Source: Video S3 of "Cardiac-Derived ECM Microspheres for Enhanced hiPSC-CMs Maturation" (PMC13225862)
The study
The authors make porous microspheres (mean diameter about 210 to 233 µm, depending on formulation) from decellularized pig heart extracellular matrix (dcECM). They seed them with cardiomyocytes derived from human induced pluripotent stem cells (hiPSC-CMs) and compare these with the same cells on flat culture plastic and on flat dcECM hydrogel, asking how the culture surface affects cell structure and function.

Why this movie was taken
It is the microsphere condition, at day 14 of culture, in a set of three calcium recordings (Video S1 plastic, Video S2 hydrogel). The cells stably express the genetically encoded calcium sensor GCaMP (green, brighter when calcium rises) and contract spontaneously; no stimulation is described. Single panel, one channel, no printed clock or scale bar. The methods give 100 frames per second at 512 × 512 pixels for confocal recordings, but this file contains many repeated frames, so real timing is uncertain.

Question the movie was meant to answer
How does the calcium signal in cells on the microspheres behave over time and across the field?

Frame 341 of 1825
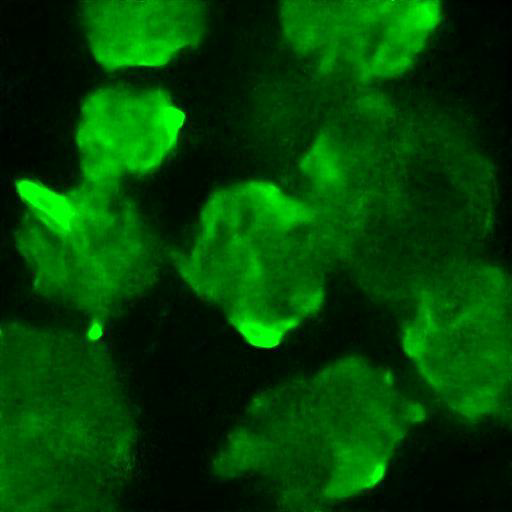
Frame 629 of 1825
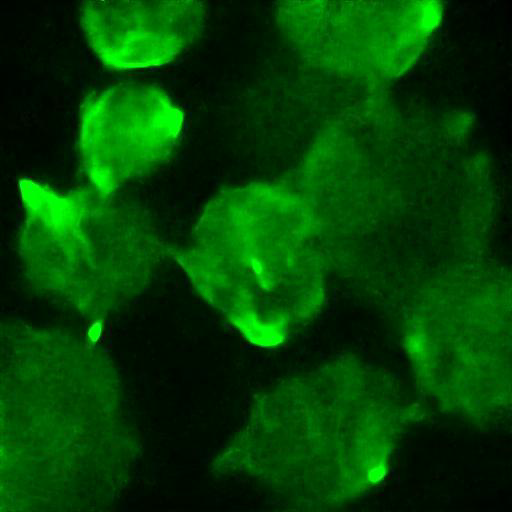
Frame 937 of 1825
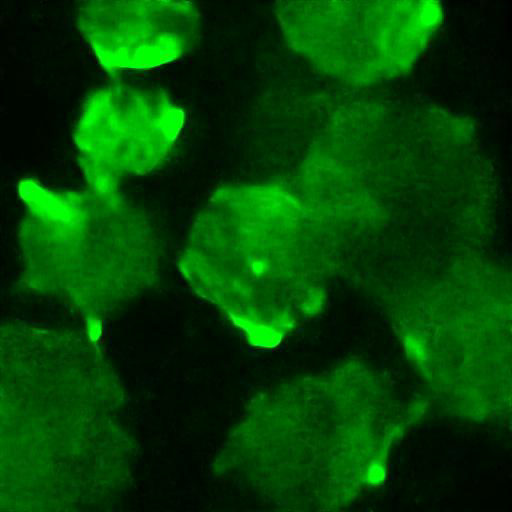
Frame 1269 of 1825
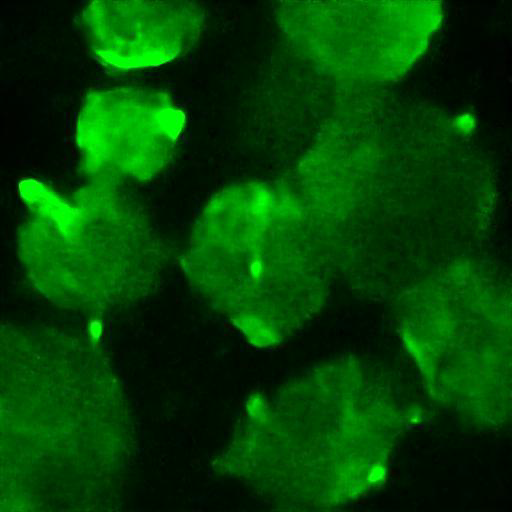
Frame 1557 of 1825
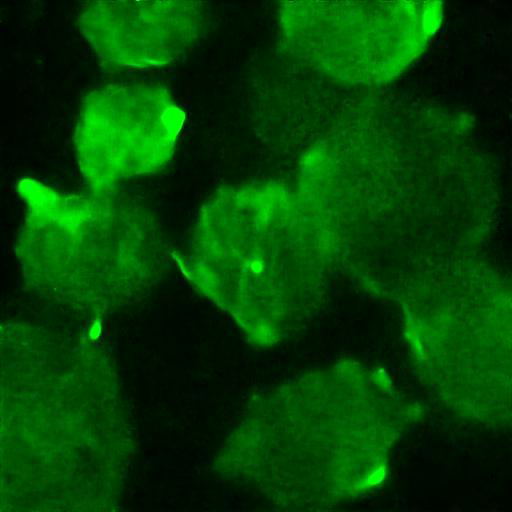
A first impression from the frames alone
A mostly silent cell group fires four rare calcium events that last longer than its neighbours' beats. Seen: events near frames 469, 777 to 805, 953 to 985 and 1221 to 1253, separated by about 180 to 310 frames. Each lasts more than 20 frames, against about 18 for a crescent beat. Inference: a poorly excitable cluster, slow clearance, non-muscle cells with slow calcium signals, or a store-driven release unrelated to an action potential. The length and rarity do not match any of the beating patches.

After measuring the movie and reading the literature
Rare, long calcium pulses in a mostly silent patch
Among lab-grown human heart cells that beat every 2 to 3.5 seconds, one patch about the size of a single cell fires only four calcium pulses in two minutes, each about one and a half times as long as its neighbours' beats, and one cell on ordinary plastic does much the same.

Most cells in this field beat steadily, every 2 to 3.5 s. At the edge of the large faint bead one patch, probably a single cell, does not. It is dark for 31 s, gives four bright calcium pulses 12 to 21 s apart, and is silent for the last 39 s (15 frames/s, recovered by matching Videos S1 and S2 to the printed axes of Fig 4C).

What the cause is cannot be tested here: there is no voltage, drug or cell-identity data. What can be tested is the event itself, and it holds. The four pulses peak at frames 481, 789, 965 and 1237, in the same pixels, and no other event reaches a quarter of their matched size. At half height they last 21-24 frames, and none of 202 beats in five neighbouring patches is as long. Unsaturated pixels give the same width. There is no paired dimming, so tissue sliding into view is unlikely.

Two limits matter. Near the top of the pulse the difference vanishes: at 70% of peak, 70 of 202 neighbour beats overlap, and a flat plateau is clear only in clipped pixels. I therefore withdraw the reading of a held plateau. Slow clearance early in the fall is not excluded, although the later fall is no slower than in neighbours. Also, 22 frames is not extreme, since the whole hydrogel sheet beats at 17.5-18.8 frames.

The other movies show how ordinary rare firing is. On plastic one cell fires seven rare, long pulses that are not in step with the sheet, and another is silent for 60 s before firing short ones. On hydrogel two rounded cells fire rarely but exactly with the sheet, which looks like intermittent capture. Of five rarely firing patches two are long and three short, so rarity does not explain length, and microspheres are not needed.

The paper does not describe or plot such cells: Fig 4C shows one regular trace per condition, analysis used three random regions, and the supplement has no calcium data. It does mention variable transient shape. Irregular rhythm and prolonged transients are known classes in single iPSC-cardiomyocytes, including some healthy ones.

Verdict: a real event in one patch, best read as a weakly coupled, slowly self-firing cardiomyocyte with long beats (about 60%). Store release, a non-muscle cell and occasional capture by a neighbour stay open. It is a modest new case of known heterogeneity, and a reminder that a few regions cannot establish synchrony.

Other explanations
1. Store release (RyR or IP3) without an action potential: about 13%. For: rare, irregular; such stores exist in these cells (PMC3069979). Against, weakly: fast rise, similar size in 4 of 4. Untested.
2. Non-muscle cell: about 11%. For: rare, no marker; glucose-free purification can leave other cells. Against, weakly: rise 4-5 frames (0.3 s). Untested.
3. Intermittent capture from a beating neighbour: about 12%. S2 shows it: x444 y140 fires with 2 of 13 sheet beats and x476 y156 with 3 (one small), onsets within 2 frames. In S3, phases to five neighbours scatter, but n=4 and an out-of-plane driver cannot exclude it.
4. Tissue moving into the section: about 4%. Against: no paired dimming beyond chance (minimum -8.2; random sets median -9.5; peak +134), same pixels in 4 of 4.
5. Slow clearance: not excluded for the first half of the fall, which clipping hides; the second half is no slower than neighbours'. In S1 x508 it is slightly slower than its sheet (6-7 against 4 frames). This is a variant of the main reading, not a separate share.
6. Noise or clipping as the whole cause: excluded at half height.

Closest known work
Nearest: PMC4550257 (opened). Single-cell calcium traces of spontaneously beating iPSC-CMs; classes include 'irregular phase' and 'plateau abnormality' (prolonged rise or decay); 13-17% of 23 healthy wild-type cells abnormal. Same: irregular rhythm and prolonged transients in single iPSC-CMs. Differs: fura-2, cells chosen because they beat. Left as new: only the example of rare and long together in a mostly silent cell beside beating tissue, 2 patches.
PMC3428352 (opened in part): simulated ultralong action potentials that lengthen at very slow rates; voltage model, not iPSC-CMs.
PMC3069979 (opened in part): hiPSC-CM transients rhythmic in 96 of 96 cells, need L-type entry, with RyR and IP3 contribution.
PMC6203247 (opened in part): GCaMP6s hPSC-CMs; no rare-event cells in the passages read.
Not opened: PMC4735644, PMC6773847.

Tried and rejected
- Hidden normal-size beats: none found.
- Clipping as cause of the half-height width: rejected.
- My own claim of a held plateau with a near-identical waveform in S1: withdrawn. It rests on clipped pixels in both movies; S1 x508 unsaturated FWHM is 20, clipped 26.
- Motion into the plane: no paired dimming.
- Rarity itself lengthens the beat: opposite weak trend; 3 of 5 rare patches short.
- Bead-specific effect: also on plastic.
- Phase locking in S3: undecided, n=4.
- An 8-px scan flagged only this patch in S3; in S1 it also flagged x108 y172, with a single faint event of 20.8 frames, too few to class.
- Top-crescent fall times in a check locked on the next beat and were discarded.
- Repeated frames: only every 4th S3 frame was decoded; all consecutive decoded frames differ.

